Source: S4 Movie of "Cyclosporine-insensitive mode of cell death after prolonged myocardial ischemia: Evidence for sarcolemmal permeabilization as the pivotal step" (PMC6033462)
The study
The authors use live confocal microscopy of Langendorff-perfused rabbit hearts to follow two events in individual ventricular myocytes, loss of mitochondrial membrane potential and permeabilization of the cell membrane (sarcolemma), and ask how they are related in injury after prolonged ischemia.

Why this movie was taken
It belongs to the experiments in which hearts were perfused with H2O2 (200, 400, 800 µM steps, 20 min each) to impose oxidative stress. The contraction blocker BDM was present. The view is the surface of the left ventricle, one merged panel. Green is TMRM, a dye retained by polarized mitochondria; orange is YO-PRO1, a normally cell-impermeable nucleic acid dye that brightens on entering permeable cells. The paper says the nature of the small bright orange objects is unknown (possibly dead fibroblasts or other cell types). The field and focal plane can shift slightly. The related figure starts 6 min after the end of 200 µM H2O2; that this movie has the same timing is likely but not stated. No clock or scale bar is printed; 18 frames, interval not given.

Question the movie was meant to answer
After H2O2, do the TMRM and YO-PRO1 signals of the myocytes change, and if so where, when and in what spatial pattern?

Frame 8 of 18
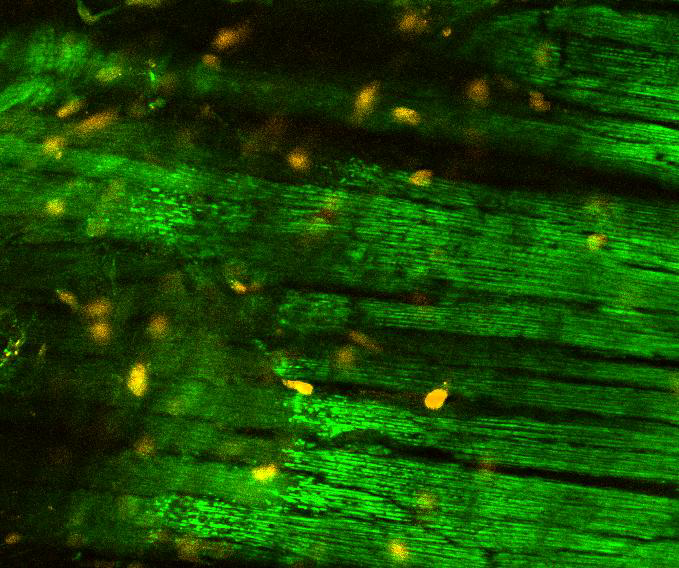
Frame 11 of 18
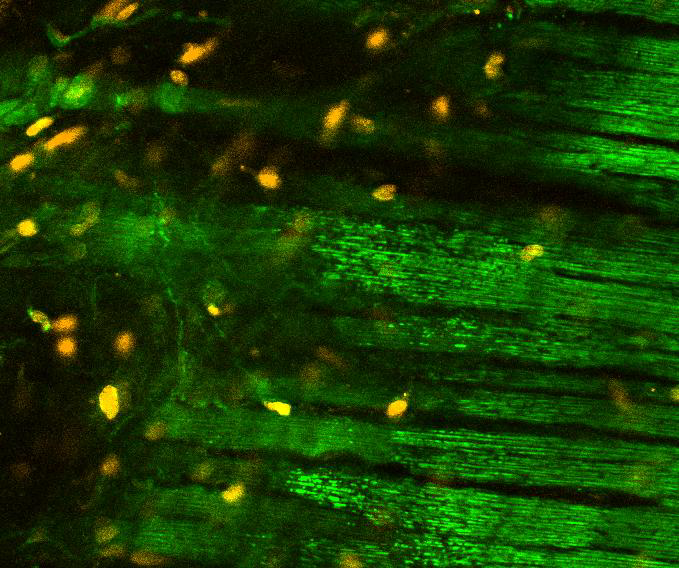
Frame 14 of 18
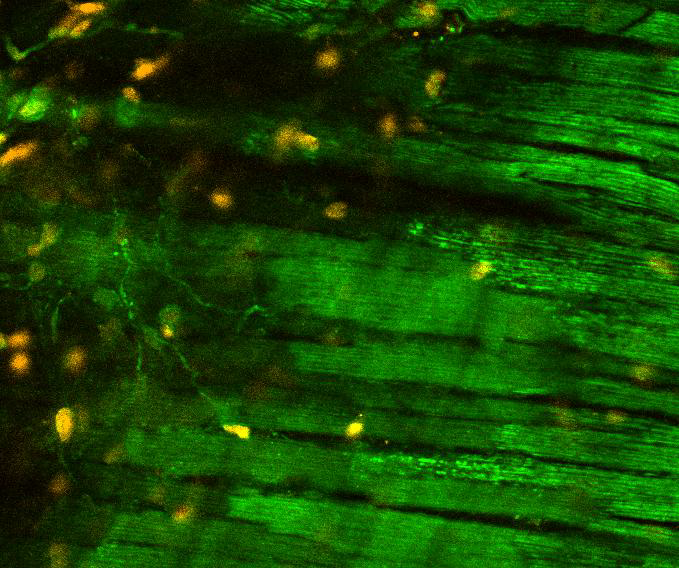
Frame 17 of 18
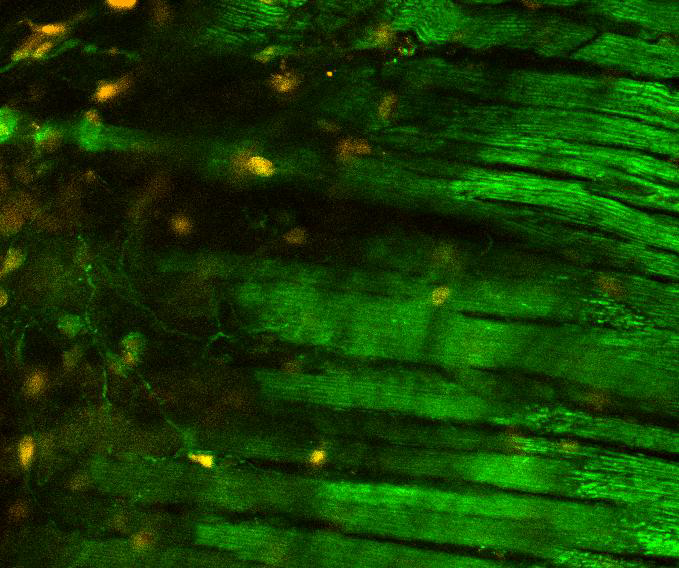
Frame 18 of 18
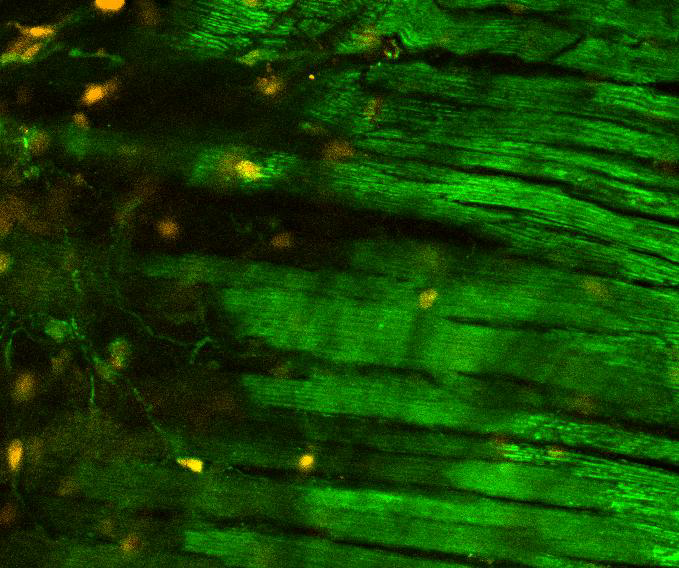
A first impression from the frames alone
Saltatory advance: the edge waits at a fixed transverse boundary, then a whole segment collapses. Seen: in the lower strip the edge of charged rows reaches a position beside the compact object by frame 10 and remains there to about frame 13, moving with the tissue. The next segment then loses its specks, starting at that boundary, and is haze by about frame 15. The following segment repeats this by frame 17. In the block above, one side of a dark gap fails by about frame 9 while the other keeps rows until about frame 11. Inference: each boundary may be an intercalated disc that imposes a delay, so a relay limited by junctional transfer is possible. Collapse starting at the shared boundary favours relay over cell-autonomous thresholds but does not prove it.

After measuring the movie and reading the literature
Mitochondrial collapse pauses once at a likely cell end
In one heart exposed to hydrogen peroxide, the edge of mitochondrial failure stood still for four frames at a likely cell end in one muscle strip while the strip beside it kept failing, and stood more briefly in that second strip; whether junctions between cells cause the wait is untested.

Three tests that the relay idea needs are missing: a label for cell ends, a gap-junction block, and a second H2O2 movie. A formal test of whether halts coincide with edges was not run, and a rough estimate says about 45% of the main strip lies within 12 px of some intensity edge. What follows rests on one movie and mainly one halt.

After H2O2 the sharp rows of charged mitochondria turn to haze, from left to right. I followed the edge in tissue coordinates, since the field drifts and the tissue between two bright objects shortens by about a third. In the strip below the cleft the front stood at -8, -7, -21 and -22 px in frames 10-13, then reached +14, about 150 and 265. At frame 14 the near end of the next segment had lost contrast and its middle had not. The strip beneath moved about 145 px between frames 12 and 13, while the first stood still, so the halt is neither field-wide nor the focus change of frames 11-12. That second strip slowed near 0 and halted at about 240 in frames 14-15. Two upper candidates jump at the focus change and are weak.

The holding place may be a cell end: green intensity differs twofold across it from frame 2 and haze keeps an edge near it at frame 18. But other edges in the same strip were passed with no visible halt, no halt was resolved at the far end of the next segment, and a repeat by frame 17 was not confirmed there. Collapse began at the near end in 3 of 3 segments with a readable direction, all in two adjacent strips and all along the general left-to-right course.

Two causes remain. Cells may have their own breaking points along a gradient, which the twofold difference before collapse favours; or junctions may delay the hand-over. Near-end-first failure fits both, so the movie cannot tell. I put relay at about one in four.

The source paper says the front crosses cell boundaries freely and contrasts it with reperfusion, where loss stays in one cell. Its Fig 4C-D already draws the scalloped front and lagging strip. What is left is the timing: a halt of perhaps two minutes beside a moving neighbour. Time is inferred from Fig 4. None of four other movies has H2O2, and the closest whole-heart paper could not be opened. Faster imaging with a junction label and a blocker would decide.

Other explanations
(a) Each cell has its own threshold along a gradient of exposure, perfusion or depth. For: twofold TMRM difference between A and B before collapse; B survives with collapsed tissue at its left and below. Against: nothing decisive; near-end-first failure is also expected under a left-to-right gradient. About 50%.
(b) Relay limited by transfer through the end-to-end junction. For: hold near a likely boundary, then collapse from it (one clear case). Against: no halt resolved at B's far end, unhalted crossing of other edges (not known to be cell ends), no test of junctions. About 25%. (a) and (b) can act together.
(c) Focus or tissue shift. Front A/B is -7 before the f11-12 change and about -21 after it, and its jumps come at f13-16, so unlikely there (about 7%). For the f11-12 jumps in the upper strips about 40%.
(d) Laser damage as trigger. The Methods say the imaging rates avoided bleaching; no unexposed field is available. Untested, thought unlikely.
(e) Shortening changes texture. Most shortening precedes f11 while B keeps its rows to f13. Unlikely.

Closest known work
Nearest opened: PMC6033462 (source; passages and Fig 4). Same: the H2O2 front, its scalloped edge and the lagging strip. Left as new: the timed halt in one strip while its neighbour advances, which qualifies 'freely crossed'.
PMC4099963 (passages read): H2O2 and mitochondrial depolarization mapped over whole guinea pig hearts; no cell-level halts in those passages. It cites Lyon 2010 (PMC3081287, waves of collapse across intact heart by title), which could not be opened.
PMC7077512 (passages read): laser-triggered within-cell waves and delays in isolated myocytes; no boundary crossing. Cites Slodzinski 2008, not opened.
PMC9852550 (passages read): monolayers; an ischemic wave and unsynchronized neighbouring cells; no junctional halts in those passages.
PMC7771078 (passages read): calcium passing cell to cell after laser injury in about 2 s; different signal, far faster.
PMC2813265 (search abstract only): model of ROS-induced ROS release.

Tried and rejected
Dense optical-flow registration bent the rows. The pixelwise collapse-time map was spoiled by dim rows and cleft edges. The first kymograph script stopped part-way and was rerun. The lane above the cleft (fit error up to 0.44), many upper-block rows and frames before f6 were set aside. A formal permutation of halts against edges was not run: the call allowance was spent. Nine literature searches found no report of halts at cell ends; two older whole-heart papers were not read.

